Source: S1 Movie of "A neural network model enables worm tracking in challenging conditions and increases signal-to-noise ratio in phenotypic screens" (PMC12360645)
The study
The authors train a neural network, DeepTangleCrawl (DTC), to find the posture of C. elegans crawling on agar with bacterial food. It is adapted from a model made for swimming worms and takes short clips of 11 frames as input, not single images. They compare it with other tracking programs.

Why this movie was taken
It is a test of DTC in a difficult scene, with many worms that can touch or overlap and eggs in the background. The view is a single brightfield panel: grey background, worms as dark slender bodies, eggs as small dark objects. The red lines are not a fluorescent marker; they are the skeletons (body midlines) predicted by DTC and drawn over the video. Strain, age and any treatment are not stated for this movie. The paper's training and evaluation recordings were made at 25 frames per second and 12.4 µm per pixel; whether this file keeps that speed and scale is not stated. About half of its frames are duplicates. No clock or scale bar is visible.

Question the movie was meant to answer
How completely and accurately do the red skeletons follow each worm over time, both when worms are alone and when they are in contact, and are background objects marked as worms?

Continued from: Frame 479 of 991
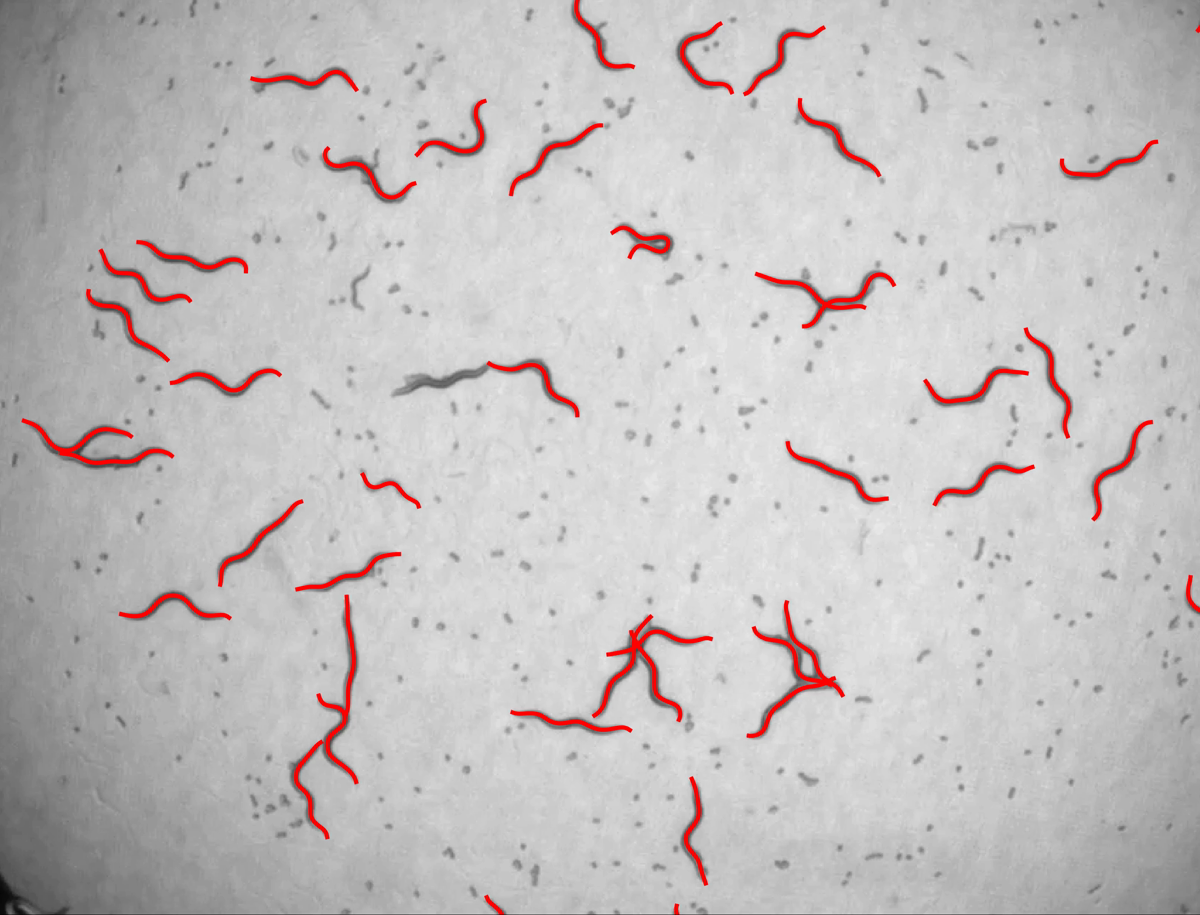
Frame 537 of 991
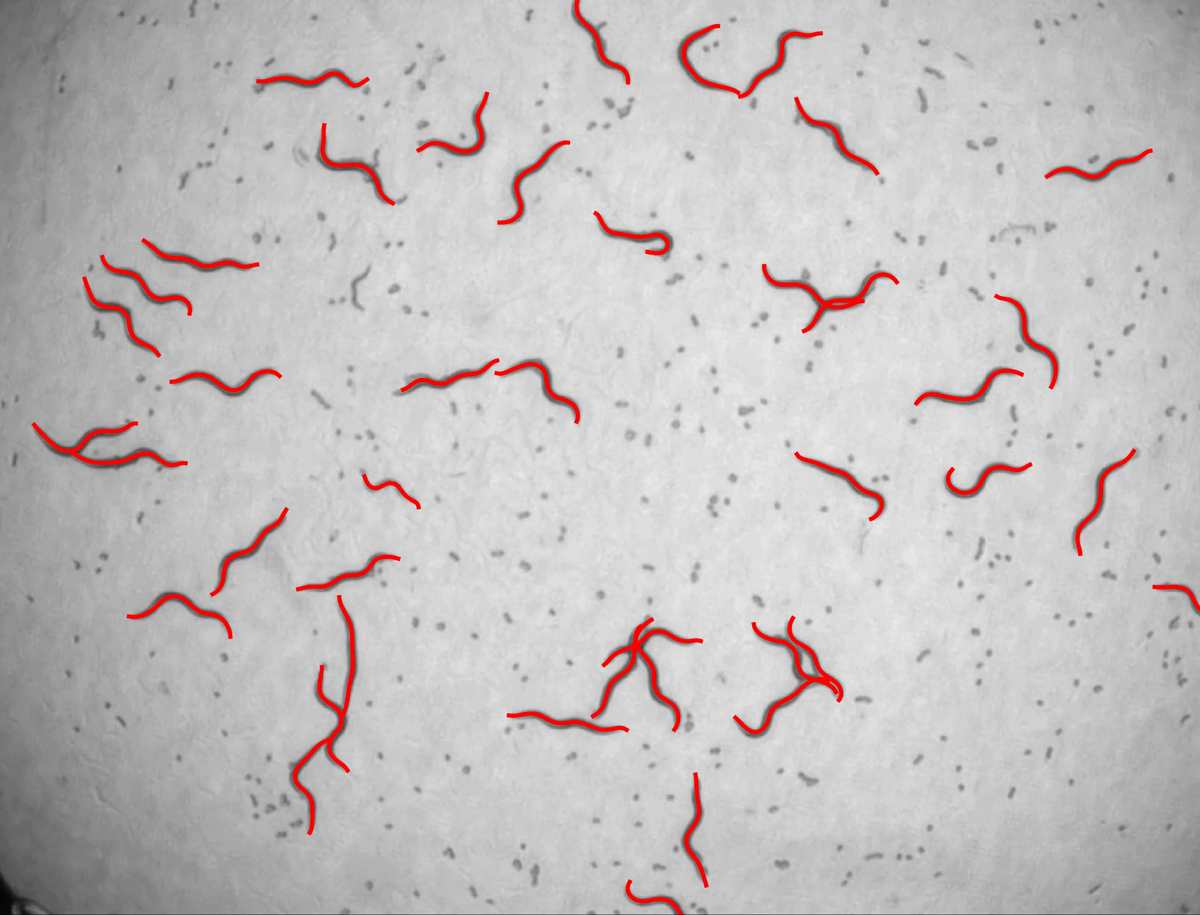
The turning worm above centre now escapes behind its curled end. The end that folded over and came out along the flank leads outward, while the opposite, tapered end is drawn around the bend, so the folded arm shortens to a hook. A body following that end through its own bend is what an omega turn should end with: in other work the head slides along the ventral side and the worm resumes forward locomotion in the opposite direction (PMC3614513). So the curled end is probably the head, and the earlier slide with the other end leading was probably the reversal that often precedes such turns.

Near the right side, the uppermost worm is nearly still at first, then crawls over a third of its length upper-end first, its body following the older bends. The worm below and left of it mainly hooks one end, probably a head bend that recruits little of the body.

At the top, two ends meet and both midlines persist; the lower-right trio also keeps three. The central left worm quickly regains one midline, but a pale strip beside its outer end remains uncovered. The short body left of centre is traced briefly, then lost while scarcely moving, so detection is intermittent. Its lower end has changed its bend since the start, so it is a living, sluggish animal rather than a shed cuticle.

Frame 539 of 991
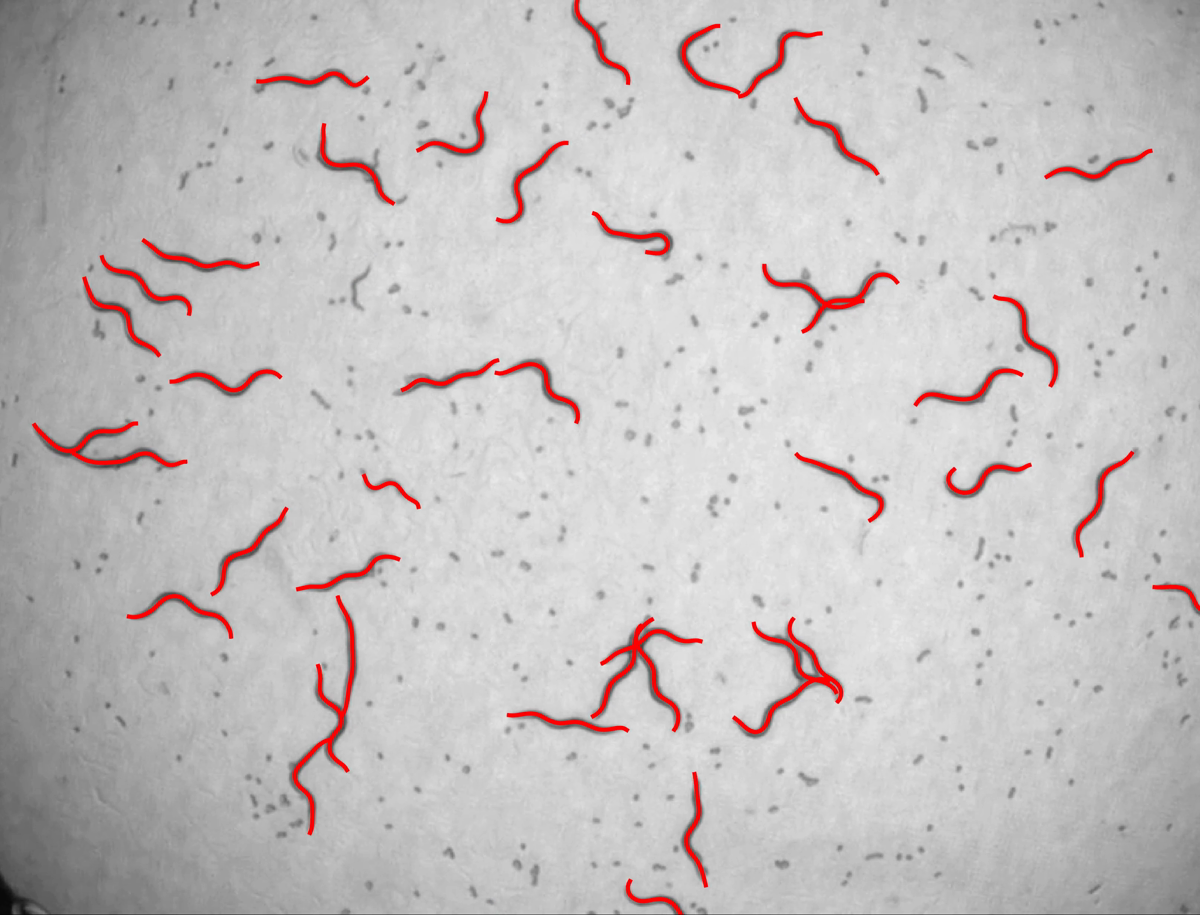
The interval is too short for a full body wave, so the worms only inch along their own tracks or hold still; no new turn or contact can be read from it. The turning worm above centre has its leading, formerly curled end advance by roughly two percent of body length while the hook at its rear keeps its shape. So small a shift is weak evidence alone, but it agrees with the escape already under way.

Near the right side, the uppermost worm still creeps upper-end first, its trailing end drawn up behind. The rightmost worm slides the other way, lower-end first, its upper tip withdrawing beside a small dark object, probably an egg. Both keep their bends, as expected when agar grip limits sideways slip. The worm with the hooked lower end pushes that tip slightly further inward, probably a small continuing head bend.

The lower-right trio keeps three midlines, the strip beside the central-right pair stays uncovered, and the short body left of centre remains untraced and motionless.

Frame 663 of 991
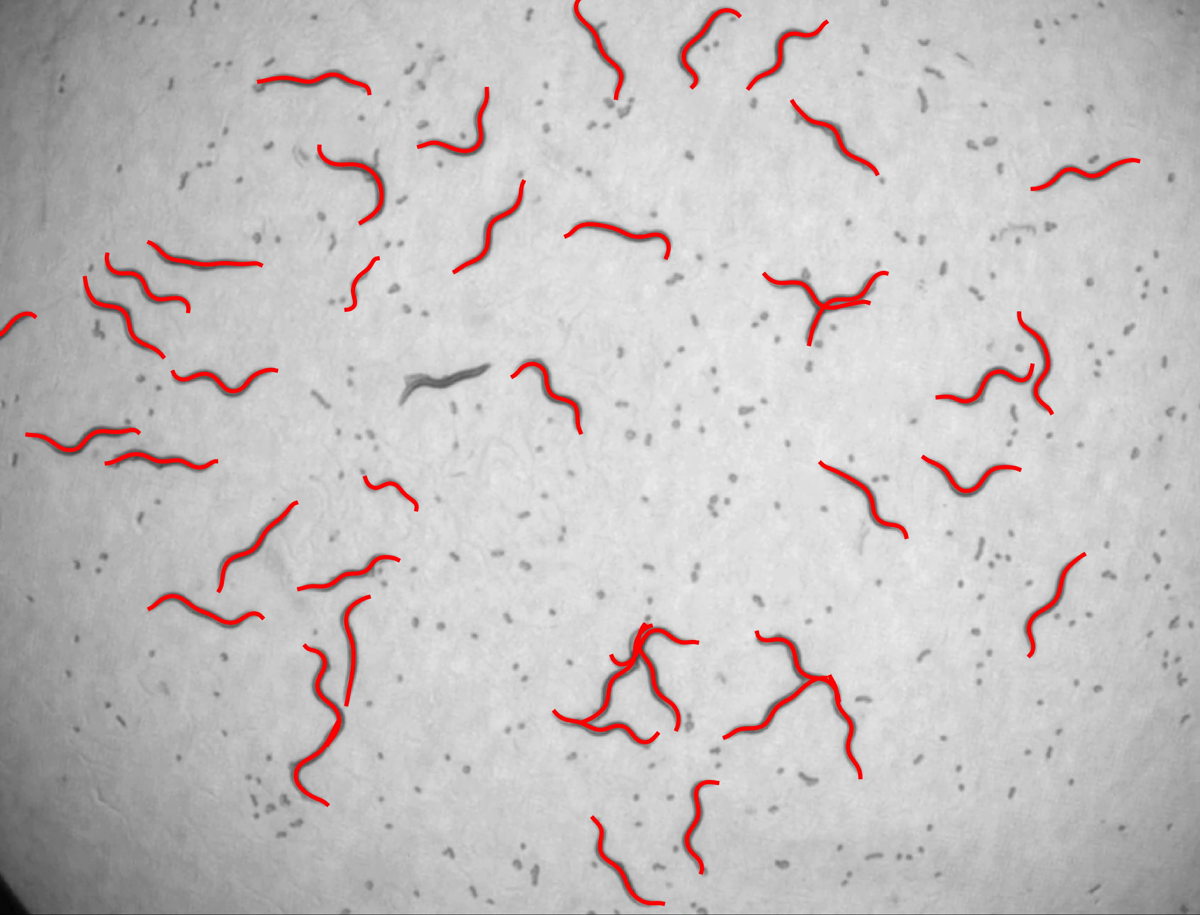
The worm above centre completes its escape: the hairpin opens early, and the body is drawn around what is left of the bend behind the formerly curled end until nearly straight, with only the trailing end still hooked. That completes an omega turn, so the curled end is probably the head. Ordinary alternating bends have replaced the deep one-sided contraction.

Near the right side, the rightmost worm travels about one body length lower-end first, its rear reaching where its front began. Sustained waves like this need motor neurons to pass the bend segment by segment. The uppermost worm there now creeps lower-end first, opposite to before, probably a switch between forward and backward command circuits. The two hooked worms below uncurl, and the left one advances hook-end first.

In the lower-right trio, one worm slides through to the far side with all three midlines kept. The left pair and the top pair separate cleanly.

The central left body loses its midline again; uncovered, it is forked at one end. The lower prong swings while the paler upper prong stays still, so the upper one may be a motionless second body or an inert remnant. The short body left of centre regains a midline. In the crossed pair, one partner slides back by about a tenth of a body length, its lower end extending as its upper-right end draws in.

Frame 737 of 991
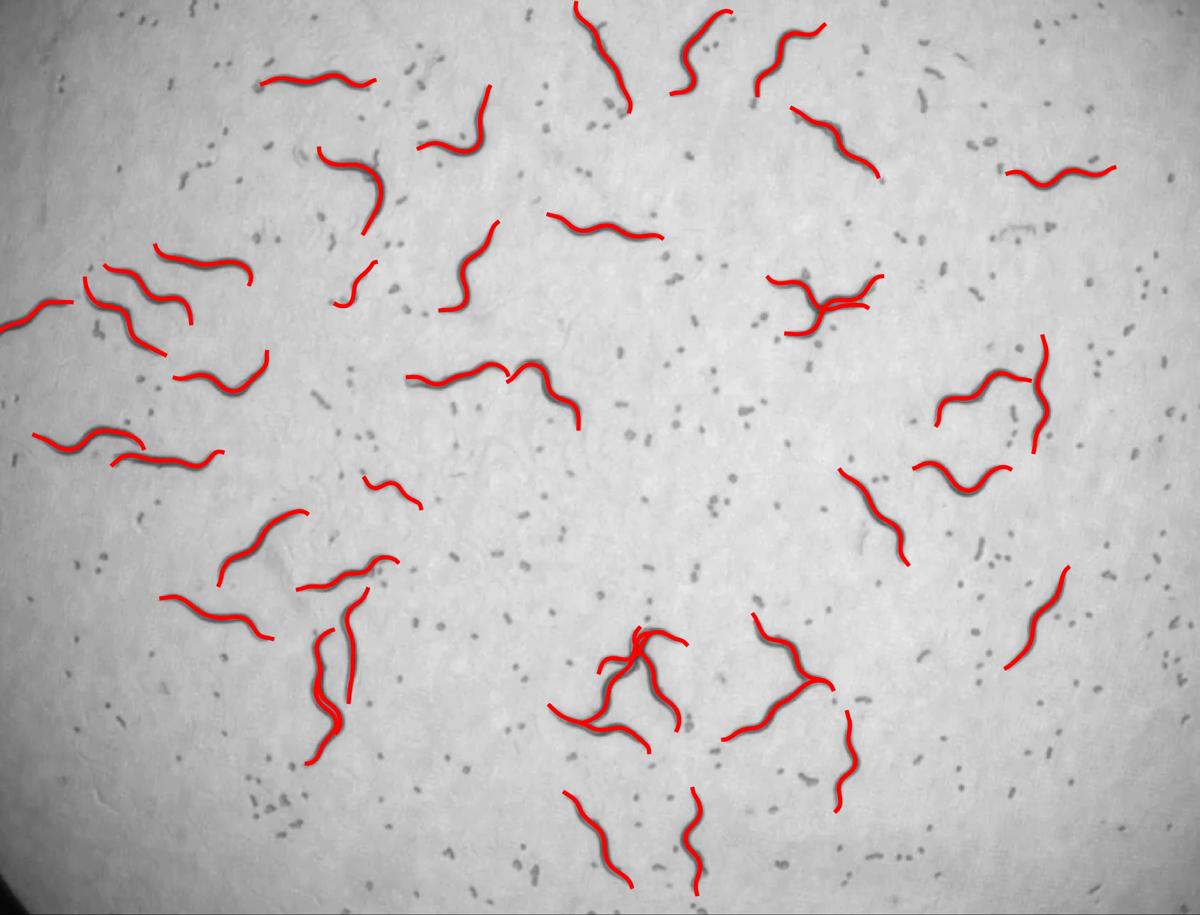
Contacts now form and break mainly through ordinary crawling. In the lower left, one worm slides up along its neighbour's flank: their combined length shortens as the rear is drawn up, while the uppermost tip sweeps across, a likely head swing. Two midlines persist through this parallel overlap. In the lower-right trio, one worm crawls downward until it clears the junction, leaving a pair.

The worm that turned above centre keeps moving with its formerly curled end leading, and the last hook at its rear straightens as it is dragged along the track. Continued travel this way is what a forward run after an omega turn should look like, which strengthens the reading of that end as the head.

In the nearly still crossed pair, the lower tip gradually swings into a hook, so at least one partner is alive and active; the right-hand ends stay doubtful. The central left body regains one early midline, then extends and bends its inner end to meet its neighbour. Its split outer end remains partly untraced; the uncovered part does not move, so it may not be a living worm. No egg is visibly traced.

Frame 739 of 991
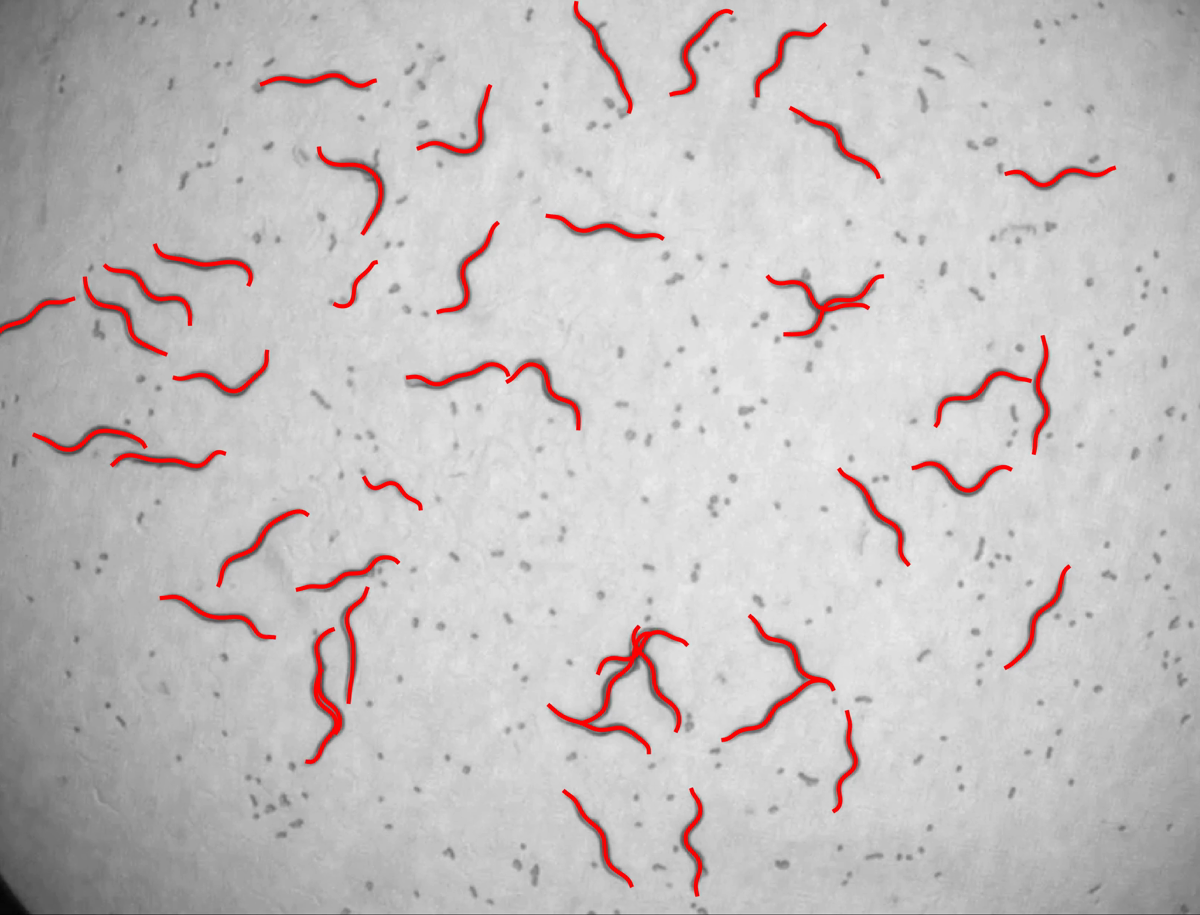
The worms barely advance: this interval again covers only a small fraction of a body wave, so the few changes are local. In the lower-right pair, the upper worm swings its free tip toward its other side by about three percent of body length, while its opposite end stays put against the neighbour. That fits a small bend by muscles near one end, perhaps a head sweep, rather than crawling, though so small a shift could partly be fitting jitter.

At the left edge, one worm inches further into view, and the lone S-shaped worm above centre shifts slightly lower-end first with both ends moving together, as expected for sliding along its own track.

The lower-right pair and the parallel pair at lower left keep separate midlines. The lower-central cluster also holds its arrangement, but a strip of dark body beside its upper junction remains uncovered. The right-hand ends of the crossed pair stay doubtful, both short bodies are traced, and no egg is visibly marked.

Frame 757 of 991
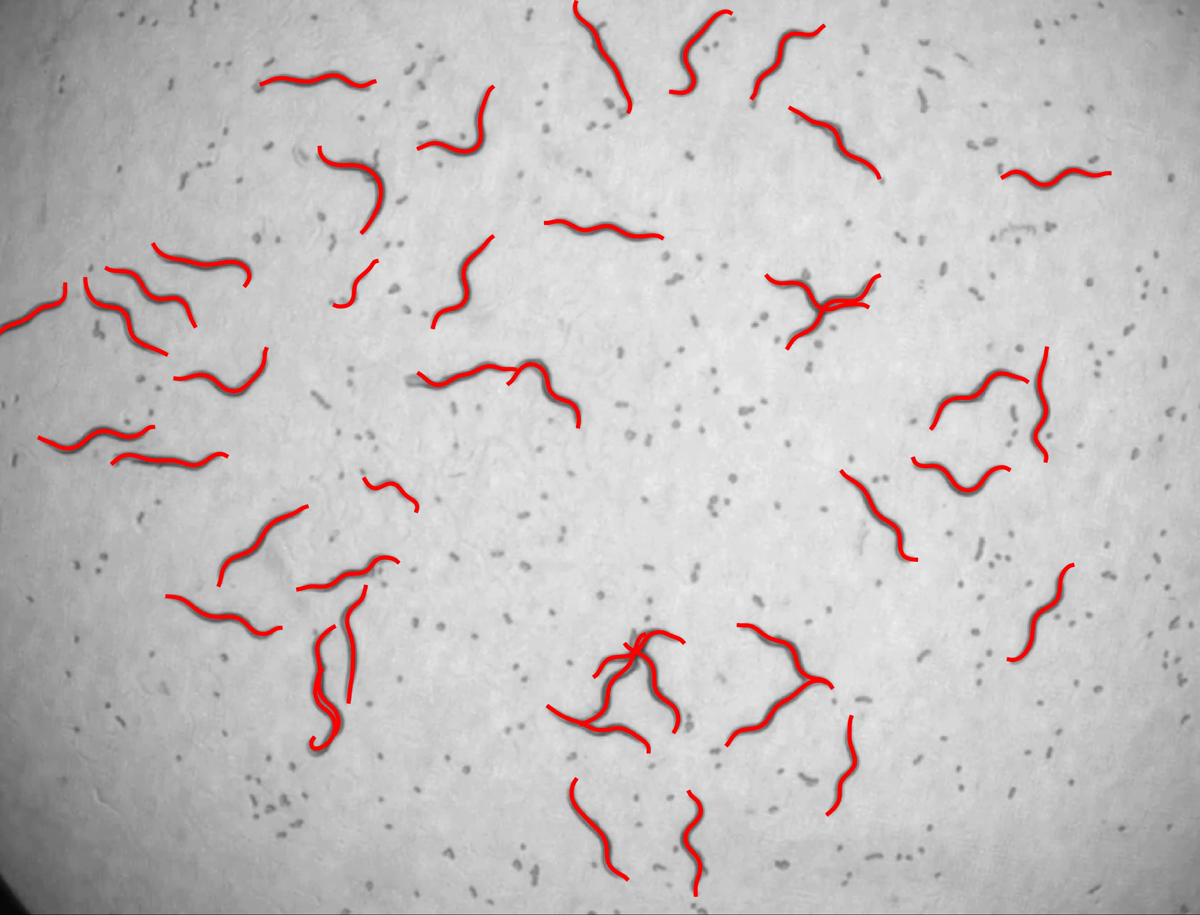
Several worms are bending a leading end ahead of forward travel: the tip changes side while the rest of the body slides along its existing curve. At the left, the upper worm of the side-by-side pair lifts its tip away from its neighbour while its rear follows slightly. The lone S-shaped worm above centre advances lower-end first by about an eighth of its length. Anterior muscles probably set each bend, then motor neurons pass it backward. In the lower-right pair, the upper worm's tip keeps swinging the same way, so the earlier small shift was bending, not fitting jitter.

In the lower-left parallel pair, the lower tip steadily curls into a hook, and both midlines survive. The crossed pair's hooked lower tip straightens, confirming activity there.

In the central left body, the midline slides inward onto its neighbour and leaves a broad outer end uncovered. This end is paler than a worm, blunt and outlined like an empty tube, and it does not move as the live worm is drawn off it. That fits an inert remnant, perhaps a carcass or shed cuticle, better than a crawling worm that DTC missed, though a motionless second worm cannot be excluded.

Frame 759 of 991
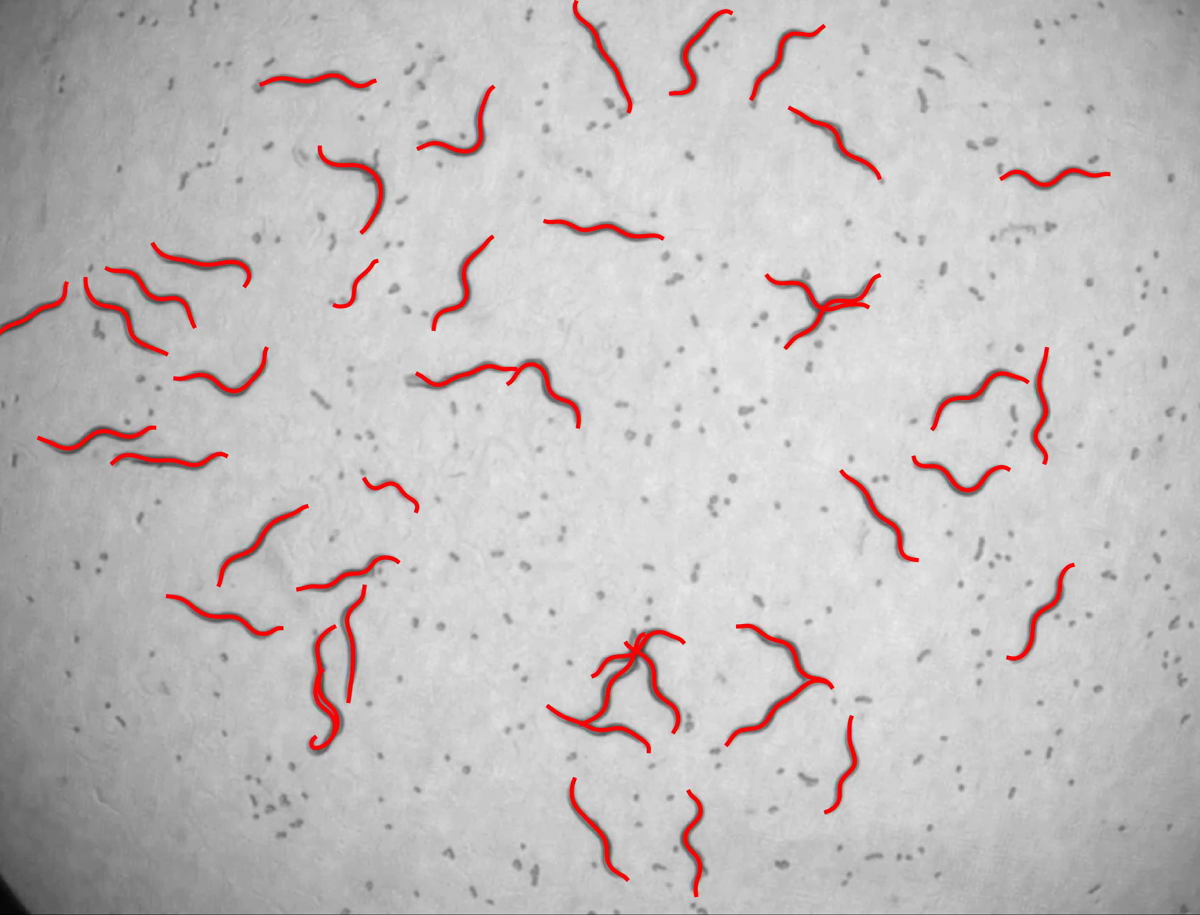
The worms are caught within a very small part of a body wave, so almost every posture is unchanged and no turn, reversal or new contact can be read. The lone S-shaped worm above centre may continue its lower-end-first slide: both ends shift the same way along the body by only one or two percent of its length. This agrees with its earlier, larger advance, but is too small to stand alone. The tips that were swinging, including those of the left side-by-side pair and the lower-right pair, now look nearly fixed, as expected if muscle bends build over longer times than this.

The lower-right pair and the lower-left parallel pair, with its hooked tip, keep separate midlines. The uncovered strip at the lower-central junction, the doubtful right-hand ends of the crossed pair and the exposed outer end of the central left body all persist, so none is a flicker of one frame; for the last, an inert object would explain this without any tracing error. Both short bodies remain traced, and no egg is visibly marked.

